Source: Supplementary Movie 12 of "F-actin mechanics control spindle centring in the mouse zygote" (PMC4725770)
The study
The authors fertilise mouse eggs in vitro and film the one-cell embryo through its first mitotic division. They use drugs and injected RNAs to ask what positions the maternal and paternal chromosomes. At this stage the two parental sets of DNA start out in separate pronuclei, and the embryo has no true centrosomes.

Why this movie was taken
It tests the contribution of microtubules. A single embryo was treated with 1 µM Nocodazole, a drug that depolymerises microtubules, around nuclear envelope breakdown (NEBD). It expresses His-RFP (histone-RFP, purple), which marks the chromosomes, shown as a projection over 20 µm and overlaid on a greyscale transmitted-light image. Microtubules are not shown. Single panel, 7 frames, one every 30 min, from NEBD; no clock is printed. Spinning disk microscopy at 37 °C. Scale bar 10 µm.

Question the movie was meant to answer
When microtubules are depolymerised from around NEBD, how do the two sets of parental chromosomes behave over time, in position and relative to each other?

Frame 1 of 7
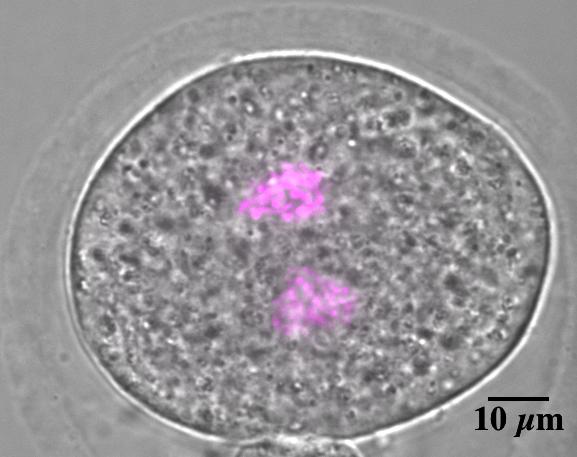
The mouse zygote is entering its first mitosis with its two parental genomes still apart. His-RFP marks two clusters of condensed, thread-like chromosomes, each about 14–15 µm long and 9–10 µm wide, with centres roughly 18 µm apart and some 7 µm of chromosome-free cytoplasm between them. They flank the cell centre, so the pronuclei had already moved inward. No pronuclear outlines or nucleoli remain in transmitted light, which fits NEBD, and each cluster probably still keeps the footprint of its former pronucleus. The cluster nearer the polar body, at the cell edge, may be maternal, but histone label cannot establish parentage; its dimmer signal could simply reflect depth.

In untreated mouse zygotes, microtubules nucleate from many acentriolar organising centres and around the chromosomes. They build a separate bipolar array around each parental set, and the two arrays then align side by side so that both genomes divide in parallel (PMC8563290). Actin also helps move and position chromosomes in mouse eggs and embryos, so it could act here too.

Nocodazole should remove the microtubule contribution, although microtubules are not shown and their loss cannot be checked here. If the sets need microtubules to meet, they should stay apart; if actin or cytoplasmic forces suffice, they may still move inward or converge. The spindle checkpoint would be expected to hold the cell in mitosis meanwhile.

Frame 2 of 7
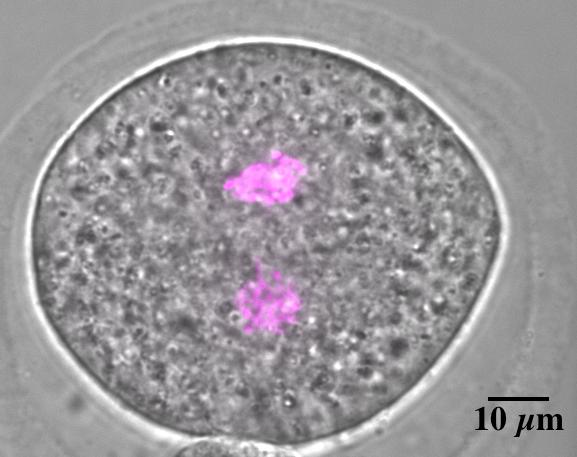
Thirty minutes after NEBD, the two parental chromosome sets have not come together. Their centres are about 20 µm apart, nearly 2 µm farther than at NEBD, and they still sit on opposite sides of the cell centre with no net inward movement. The line joining them has turned by about 13°, more than the polar body has moved around the cell (about 5°), and the set farther from the polar body has not turned. Part of that turn is therefore probably the other set pulling in unevenly, rather than the whole embryo rolling. In the study's untreated embryo the two groups are also still separate at this time, so failure to meet by 30 min does not yet show a need for microtubules.

Each set is, however, tightening on its own, losing roughly 15–20% of its projected area. The set farther from the polar body has lost most of its internal gaps and become a near-solid clump, while the other has narrowed to roughly 10–11 µm but stays looser, with separate chromosomes and one thread projecting toward its partner. Condensin-driven compaction probably contributes. Actin could too: in mouse embryos a nuclear F-actin network contracts after NEBD and gathers chromosomes without microtubules (PMC12719554). Neither set forms a metaphase plate, consistent with spindle loss.

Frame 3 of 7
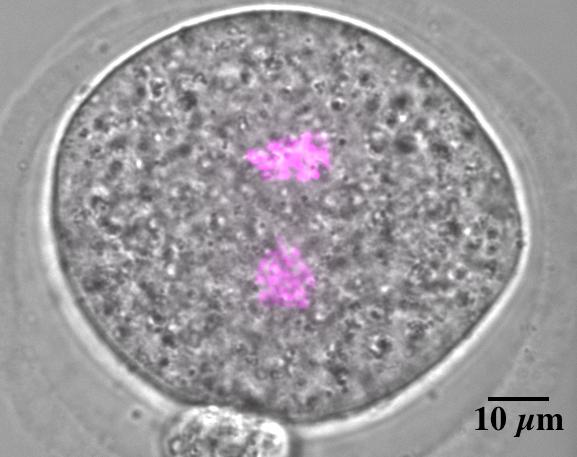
One hour after NEBD, the parental chromosome sets remain stalled apart. Their centres are still about 20 µm from each other, and each lies about 10 µm from the cell centre. Both sets shifted together with the whole cell and polar body, so this is embryo drift rather than chromosome transport. Whatever actin or cytoplasmic forces remain have produced no measurable convergence or centring in an hour, which strengthens the case that microtubules are needed to unite the genomes.

The set nearer the polar body gathers slightly more, with fewer gaps and a less prominent thread toward its partner. The other set stays about 14 µm long but now shows lobed edges and small gaps, so its near-solid look earlier was probably partly chromosome overlap or orientation in the projection, and its tightening has not continued.

The chromosomes remain condensed and unsegregated. This fits mitotic arrest but does not yet prove it, since untreated zygotes may also still be in metaphase at this point.

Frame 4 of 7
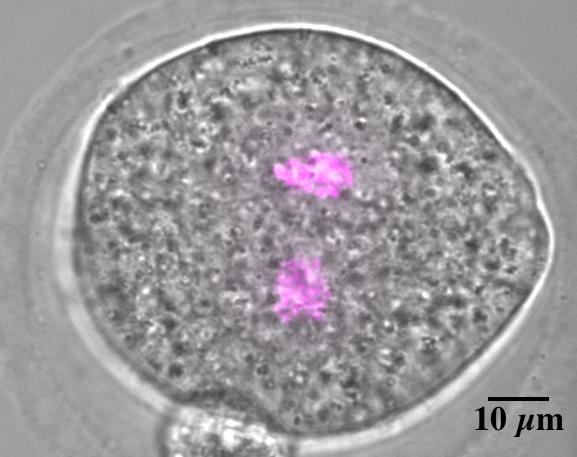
Ninety minutes after NEBD, the two parental chromosome sets remain separate. Their centres are still about 19 µm apart, a difference from the last frame too small to count as convergence. Both sets moved largely with the drifting cell, each staying about 9–10 µm from its centre, so neither is measurably centring.

What changes is mainly local packing. The set farther from the polar body is slightly more compact, at about 13 by 8 µm, with fewer gaps. The other no longer extends a clear thread toward its partner but stays loose, with chromosome ends projecting from its edge. Continued condensation or residual actin could contribute, though reorientation in the projection could also explain it.

The cell has become more pointed on one side, without a cleavage furrow. Uneven actomyosin tension is one possible cause, since microtubule loss activates Rho contractility in other cells, but rolling could also expose an existing bulge. The chromosomes remain condensed and unsegregated, increasingly consistent with checkpoint arrest as untreated zygotes approach anaphase.

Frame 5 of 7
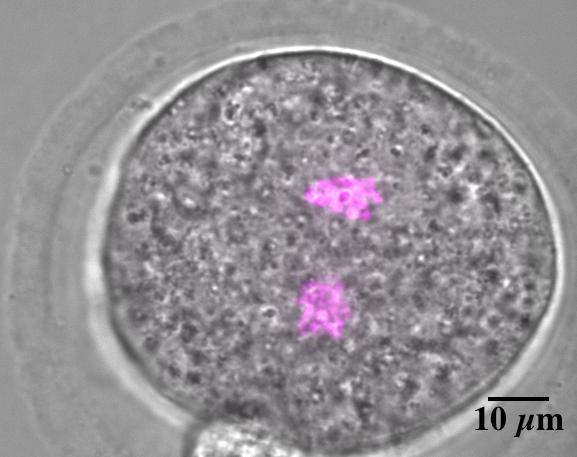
Two hours after NEBD, the two parental chromosome sets are still stranded apart. Their centres lie about 18.5 µm from each other, a little less than before, but the chromosome-free cytoplasm between them has not clearly narrowed and still spans about 9 µm. Each remains 9–10 µm from the cell centre, because they moved mostly with the drifting cell and polar body rather than through the cytoplasm.

The cell's pointed side has rounded off without a furrow forming, so that bulge was not the start of cytokinesis. Transient actomyosin contraction followed by relaxation could explain it, though out-of-plane rolling remains possible. If the cortex did change shape, it did so without bringing the genomes together.

Within each set, the chromosomes look thicker and more knobbly, and both sets shrink slightly. The one nearer the polar body now measures about 10.5 by 9.5 µm but remains looser than its partner. Continued condensation during a prolonged mitosis is a likely cause. In other work, untreated mouse zygotes reach anaphase about 1.5–2 h after NEBD (PMC5575289), but the study's own untreated embryo is still in metaphase at 2 h. The absence of segregation or nuclear re-formation is therefore suggestive of checkpoint arrest rather than decisive yet.

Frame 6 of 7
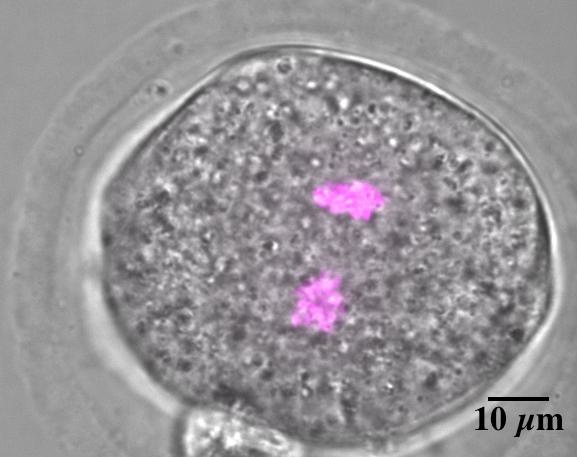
Two and a half hours after NEBD, the zygote still holds its parental genomes as two separate condensed sets. Their centres are now about 17.7 µm apart, roughly 1 µm closer than before, continuing a slow shortening from about 20 µm at 30 min. This is not convergence: the chromosome-free cytoplasm between the sets still spans about 9 µm, because the sets have shrunk as their centres came closer, and a slight tilt of the embryo would also shorten the projected distance. Each set stays about 8–10 µm from the cell centre.

The set farther from the polar body packs more tightly, to about 12 by 6.5 µm, and its internal gaps have mostly closed; overlap in the projection may add to this. Its partner remains loose, with knobbly chromosome ends.

The cell outline turns angular again, with flattened sides but no furrow. Repeated shape change fits fluctuating actomyosin tension, though rolling is not excluded. The study's untreated embryo has separated its chromosomes and begun to furrow by this time, so persistent condensation makes checkpoint arrest the likely explanation. In other work, nocodazole arrests mouse zygotes in this way, and most escape when checkpoint proteins are depleted (PMC3123354).

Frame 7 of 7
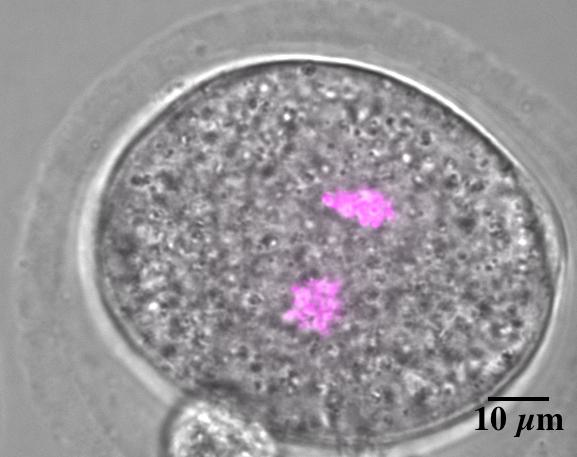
Three hours after NEBD, the zygote has still not united its parental genomes. The two chromosome sets remain about 18 µm apart, essentially their starting separation, and each lies about 9 µm from the cell centre. The slight approach in the last interval did not continue, and the line joining the sets turned the same way as the polar body, so the embryo rolled as a whole.

Each set holds its shape. The one farther from the polar body stays compact, about 12 by 7 µm, with a knob of chromatin at one end, and its partner remains looser. The cell has smoothed back to an oval without a furrow, consistent with fluctuating cortical tension or rolling.

Compaction within each set is therefore separable from convergence, which probably needs spindle microtubules; whatever actin or cytoplasmic forces remained did not substitute. Persistent condensation well past normal anaphase fits checkpoint arrest. This is one embryo, with neither microtubule loss nor checkpoint activity shown directly.

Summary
In a mouse zygote, the parental genomes enter mitosis as separate chromosome sets. In untreated zygotes, acentriolar microtubules build an array around each set, and the two arrays align side by side for division (PMC8563290). In this nocodazole-treated embryo, His-RFP shows two condensed sets about 18 µm apart at NEBD, with clear cytoplasm between them. Their centres are 20 µm apart at 30 min, then come slowly closer, to about 18 µm at 2.5–3 h. The chromosome-free gap does not close: it is about 7 µm at NEBD and 9 µm from 1 h onward. Each set remains roughly 8–10 µm from the cell centre, moving mainly as the embryo drifts and, after 30 min, rolls by about 25°.

Each set nevertheless gathers locally. The one farther from the polar body shrinks unevenly from about 15 by 9.5 µm to a compact 12 by 6.5 µm mass. Its partner goes from about 14 by 10 µm to 10 by 9 µm and stays looser. Condensin-driven compaction probably contributes. The cell outline becomes more pointed up to 1.5 h, rounds off, and is angular again at 2.5 h, without a furrow. No metaphase plate, segregation or nuclear re-formation appears by 3 h, consistent with the checkpoint-dependent arrest that nocodazole causes in mouse zygotes (PMC3123354).

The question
After nocodazole treatment around NEBD, the two parental chromosome sets neither unite nor centre. They remain separate on opposite sides of the cell centre for 3 h, while each compacts in place. Frame 1 gives the starting positions, frame 2 shows them slightly farther apart, and frames 3–7 show centre distances falling by about 2 µm, which shrinkage and tilt could produce, with the gap still open. Companion movies sharpen the contrast. In the untreated embryo the two groups are still separate at 1 h but form one array by 1.5 h, and the chromosomes separate by 2.5 h. In an embryo given cytochalasin D around NEBD the sets join within 30 min but stay off-centre. Together these suggest that microtubules unite the sets, while actin matters more for centring. Limits remain: each condition is one embryo, both companions began with their sets closer (about 12–14 µm), distances are projected, and microtubule loss is not shown.

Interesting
The two sets compact differently: from 30 min to 3 h the one farther from the polar body loses about a quarter of its projected area, the other about 15%. Parental chromatin might differ in condensation, but orientation could explain this; low confidence. Parent-specific chromatin marks and 3D volumes across many embryos would test it.

Each set stays together for 3 h without scattering, although spindle forces should be absent. I am confident of the cohesion, but not of its cause. Actin looks unlikely to be essential once the sets have gathered: in a companion embryo given cytochalasin D and nocodazole in metaphase, the chromosomes stay clustered for 45 min. Chromosome adhesion or viscous cytoplasm could hold them. In human cells the surface protein Ki-67 keeps early mitotic chromosomes apart, and its loss makes them stick together (PMC8786303). If adhesion limited by Ki-67 holds the sets here, depleting Ki-67 should tighten them and overexpressing it should loosen them; adding both drugs at NEBD would test actin in the initial gathering.

The cell outline is pointed in frames 2–4, most in frame 4, and angular in frame 6, but smoother in frames 5 and 7. Microtubule loss could release GEF-H1 and raise Rho-driven contractility, as in other cells. However, a companion embryo given nocodazole in metaphase stays round for 3 h, so this is not a constant effect of the drug; rolling is another alternative. Confidence is moderate for the shape change and low for the mechanism. Faster 3D imaging of the membrane and myosin, with and without a ROCK inhibitor, would test it.

